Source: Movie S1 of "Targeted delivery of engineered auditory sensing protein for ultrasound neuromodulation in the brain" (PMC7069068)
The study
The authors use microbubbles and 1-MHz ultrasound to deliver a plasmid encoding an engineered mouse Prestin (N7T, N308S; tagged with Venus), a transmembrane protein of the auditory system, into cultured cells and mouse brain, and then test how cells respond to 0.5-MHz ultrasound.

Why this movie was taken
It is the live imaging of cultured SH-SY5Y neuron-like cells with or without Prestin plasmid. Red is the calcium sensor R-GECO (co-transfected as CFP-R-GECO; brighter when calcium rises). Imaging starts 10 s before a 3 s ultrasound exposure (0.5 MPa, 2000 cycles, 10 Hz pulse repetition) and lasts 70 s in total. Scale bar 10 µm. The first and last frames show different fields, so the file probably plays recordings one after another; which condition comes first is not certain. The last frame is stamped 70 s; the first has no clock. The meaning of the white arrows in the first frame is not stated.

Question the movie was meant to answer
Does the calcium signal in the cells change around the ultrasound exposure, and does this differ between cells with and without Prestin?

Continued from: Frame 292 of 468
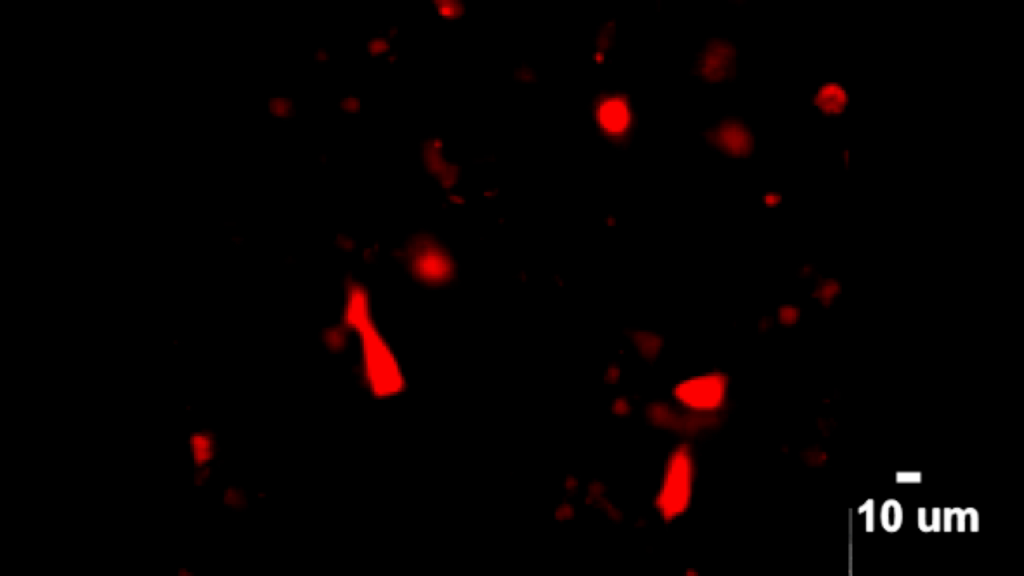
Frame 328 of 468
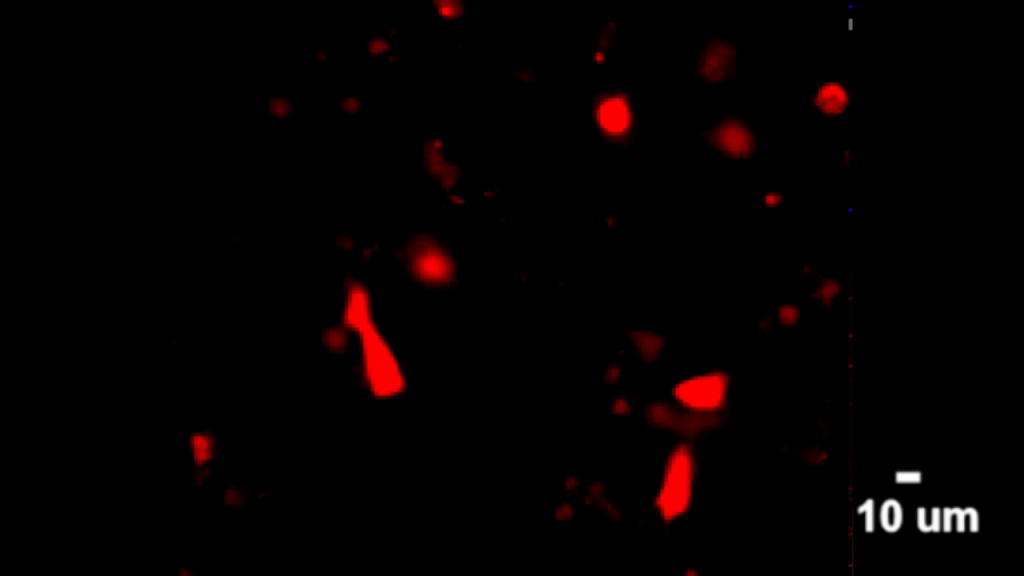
The SH-SY5Y cells without Prestin hold their calcium steady, with no convincing R-GECO change in any cell. In the dim cells, this steadiness fits a resting balance in which pumps export or store calcium as fast as it leaks in. With no clock in view, these could still be pre-ultrasound frames, so they do not yet count as a failure to respond.

Five cells are briefly arrowed: the elongated cell, the rounded cell near its tip, two dimmer cells far from it and a dim triangular cell near the wedge. In the Prestin-expressing culture all five arrowed cells later responded; here the arrows probably mark the cells chosen for comparison. The three dim ones offer the fairest test. The rounded cell and the narrow, arrowed end of the elongated cell also have some room to brighten, whereas the elongated cell's body is saturated, so a flat signal there would say little about its calcium.

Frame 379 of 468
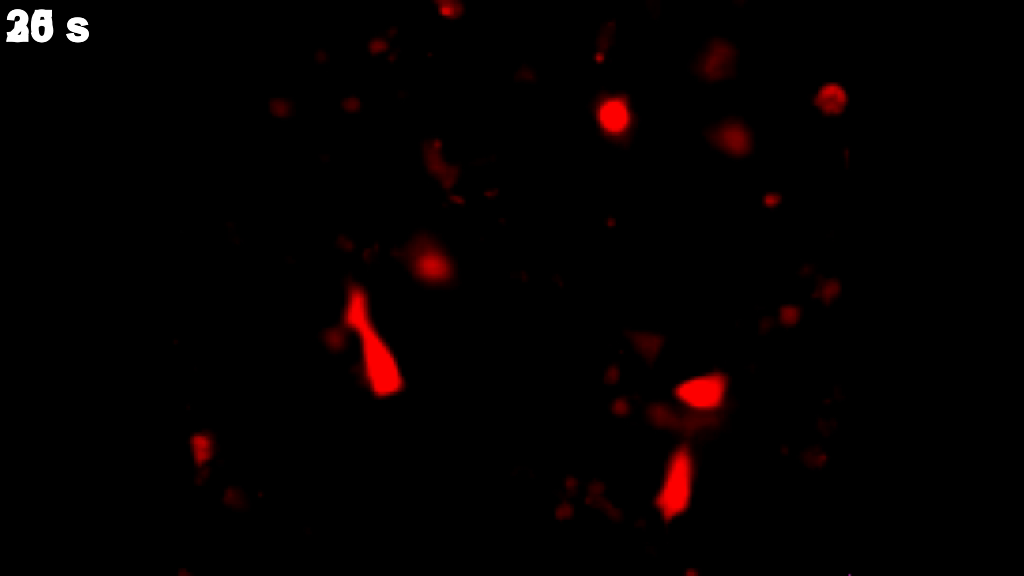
The SH-SY5Y cells without Prestin show no calcium rise through ultrasound and the period when the earlier responders rose. The clock confirms that the arrowed frames were pre-ultrasound: "US on" appears at 10 s, yet R-GECO does not brighten in any cell through 15, 20 and 25 s, or as the clock turns to 30 s. The dim triangular cell and the other dim arrowed cells had room to report a rise. Brighter cells instead fade gradually: the rounded cell near the elongated one loses about a fifth, and the saturated areas of the elongated, wedge-shaped and spindle-shaped cells shrink. A large hidden rise should have spread their saturated edges, as it did in the angular cell of the first culture, so these cells probably did not respond either. Bleaching is the likeliest cause of the fade, though slowly falling calcium or slight defocus could contribute.

Any native channels that opened probably admitted too little calcium to overcome buffering and pumping. R-GECO responds best at several hundred nanomolar, so smaller rises could be missed.

This flat response weakens general membrane tearing, heating or native channels as sufficient explanations for the first culture's transients, and fits Prestin increasing sensitivity. With one field per condition, differences in cell health, sensor level or delivered pressure remain possible.

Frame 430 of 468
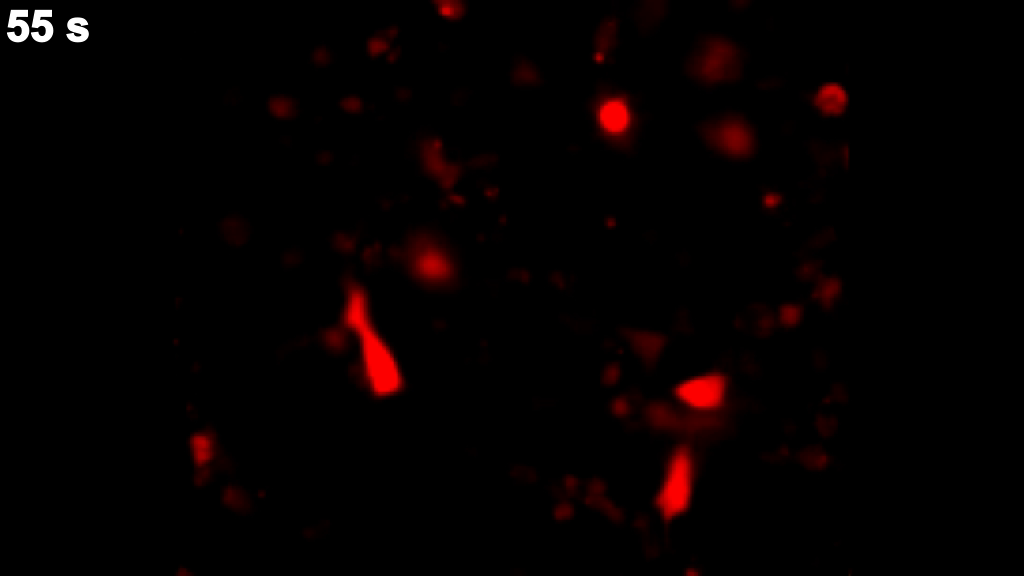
The SH-SY5Y cells without Prestin still produce no calcium transient, now 45 s after ultrasound onset. From 30 to 55 s no cell shows the steep rise and decay seen in the bent cell and its neighbour of the first culture, and the dim triangular cell, which had room to brighten, gains only about a tenth to a sixth. Together with the earlier frames, this covers the window in which slower routes, such as ER release or ATP signalling between cells, could have recruited late responders. The continuing quiet also makes spontaneous firing a weaker explanation for those earlier responses.

The faintest cells do become slightly more visible, gradually and across the whole field, while the rounded cell, the narrow end of the elongated cell and the spindle-shaped cell keep dimming. A slow rise in resting calcium, from a small leak or store-operated entry, could brighten faint cells, but opposite drifts in faint and bright cells fit a changing display floor plus bleaching, or slight defocus, better. R-GECO1 can also brighten under blue or green light without calcium changing (PMC3586699), though the illumination here is unknown. The saturated areas keep shrinking, so nothing suggests a large rise hidden above the ceiling.

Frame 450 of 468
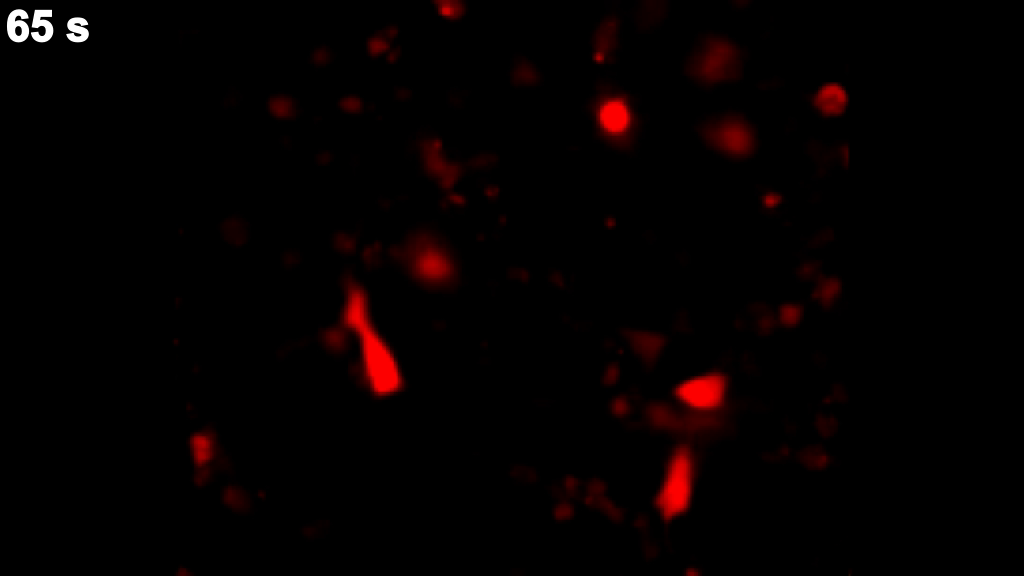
The SH-SY5Y cells without Prestin stay quiet to 65 s, 55 s after ultrasound onset. No cell starts a calcium transient: R-GECO in the dim triangular cell ends about where it began, and the rounded cell near the elongated one, which also has room to brighten, drifts slightly down.

The slight brightening I noted in the faintest cells does not continue: it dips a little near 60 s and partly returns, across the field. A progressive calcium leak would more likely keep building in particular cells, so imaging or display drift remains the better explanation, though a small rise that had already levelled off cannot be excluded.

The cells also keep their outlines, with no visible swelling or blebbing, so nothing suggests delayed membrane failure. This quiet therefore probably reflects intact calcium control, with too little influx or store release to trigger a detectable response. The saturated areas go on shrinking slowly, which fits bleaching and gives no sign of a large rise in those cells.

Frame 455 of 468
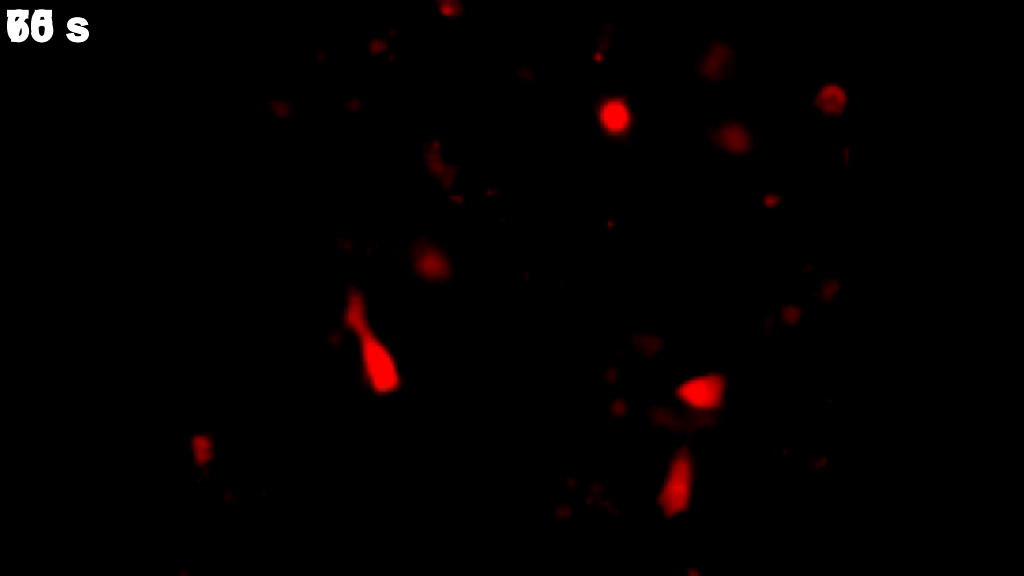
The SH-SY5Y cells without Prestin show no calcium event here and probably remain at rest. R-GECO dims abruptly in every cell together, as the clock turns to 70 s: the triangular cell and small rounded cells lose about half their signal, the faintest almost all of it, and bright cells much less. Pumps clearing calcium would act at each cell's own pace, and these cells had no transient to clear. The first culture dimmed in the same graded way at 60 s, so both steps probably come from a change of display floor or background subtraction rather than from the cells. Brightness should not be compared across this step.

The spindle-shaped cell now shows graded signal throughout, completing a fall below the display ceiling that was already under way, whereas much of the elongated and wedge-shaped cells stays saturated. That fits unequal sensor expression, though differences in resting calcium remain possible.

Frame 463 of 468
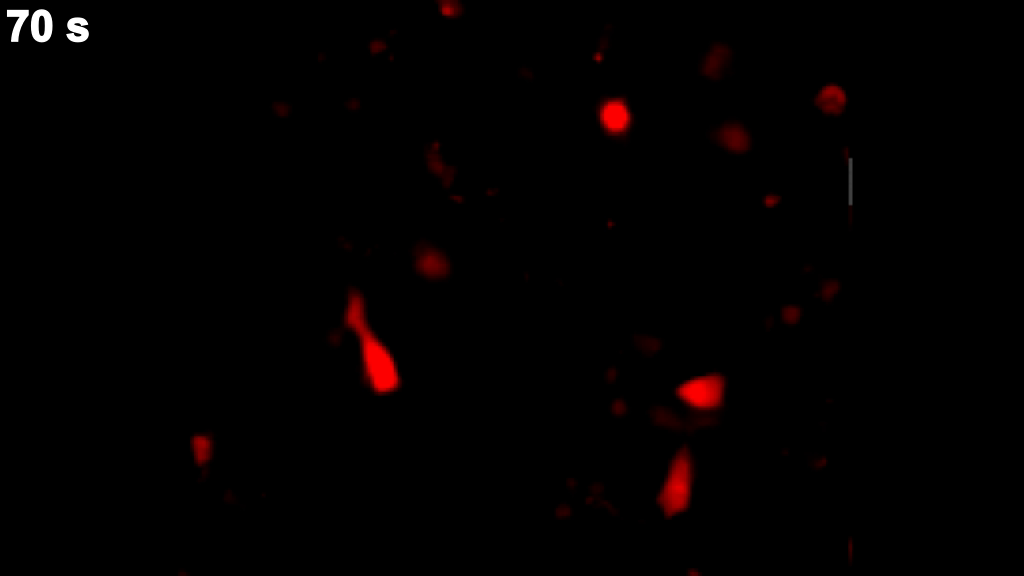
The SH-SY5Y cells without Prestin reach the end of their recording, at 70 s, with no visible calcium transient. In the 60 s since ultrasound onset, no cell with room to brighten has shown the rise and recovery seen in the first culture, so any influx or store release probably stayed within what buffering and pumps could absorb.

R-GECO stays much dimmer in the dim triangular cell and the other faint cells than before the sudden step, and nearly constant once the 70 s clock is clean. Because the loss is shared, abrupt and greatest in the faintest cells, a change of display floor is likelier than synchronized calcium removal or bleaching.

Together, the recordings support Prestin making some cells more responsive to ultrasound. They do not show whether Prestin acts through membrane mechanics, voltage or native channels, and with one field per condition, a first response that appears slightly before the ultrasound caption, and several saturated cells, the evidence remains modest.

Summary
SH-SY5Y cells keep cytosolic calcium low by pumping it out or into the ER, so channel opening or store release can raise it quickly, and R-GECO reports the rise. In the first culture, titled Prestin-expressing, one bent cell raised its signal about fourfold as ultrasound came on at 10 s; its first brightening shows while the clock still reads 5 s, a moment before the "US on" caption. Two distant, near-dark cells followed by 15 s, the rounded cell adjoining the bent one peaked near 20 s, and one faint cell brightened briefly near 20 s. These are the five arrowed cells. The saturated angular cell probably responded too, since its edge brightened from 15 s and slowly dimmed. The distant pair faded by about 30 s. The bent cell lost half its rise by about 30 s and was still about a fifth above baseline at 60 s, probably as pumps and exchangers outpaced influx. No responder fired again by 70 s, and most cells never responded.

In the cells without Prestin, ultrasound also came on at 10 s, but no cell showed a transient through 70 s. Brighter cells faded slowly, probably by bleaching, and the saturated areas shrank. Sudden field-wide dimming near the end of both recordings was probably a display effect. Influx, ER release and Prestin's own action were not seen directly.

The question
Partly answered. Calcium rose around ultrasound in several cells of the Prestin-expressing culture (frames 70 to 115 for the first rise, to 165 for later ones, to 201 for recovery). The culture without Prestin stayed flat through the same period (frames 328 to 463, especially 379). Titles before each recording name the condition (frames 1 to 60 and 227 to 284). This difference fits Prestin making some cells more responsive to ultrasound, and agrees with later work in which this mutant Prestin, but not wild type, gave calcium influx in HEK293T cells under the same 3 s exposure (PMC12846731).

It is not clear proof. Venus is not shown, and each condition has one field with few responders. The clock advances in 5 s steps and may be loosely aligned with the images, so whether the first rise strictly followed onset is unresolved. Saturated cells can report a rise only at their edges, and the mechanism remains untested.

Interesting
1. The rounded cell adjoining the bent cell peaked about 10 s after it had brightened. ATP release or gap junctions could have recruited it, but it began together with the distant pair, so an independent, late response is at least as likely. Confidence is low, from one pair. Apyrase, purinergic blockers or gap-junction blockers, with faster imaging, would test this.

2. Calcium took tens of seconds to recover after a 3 s exposure, far slower than R-GECO1 itself, whose decay half-time is about 0.1 s in solution (PMC3586699). I am fairly sure of the slow fall, less of its cause: prolonged influx, ER release, slow clearance or a small, resealed membrane tear. Calcium-free medium, thapsigargin and a membrane-impermeant dye during exposure would separate these; the study's supplement lists an experiment attributing the rise to extracellular calcium.

3. Only a few cells of the Prestin-expressing culture responded, while others with room to brighten did not. Prestin level could set a threshold, but excitability, health or local pressure could too. The selectivity is clear among visible cells; its cause is a guess. Matching each cell's response to membrane Venus, normalising R-GECO to CFP and repeating the exposure would test it.

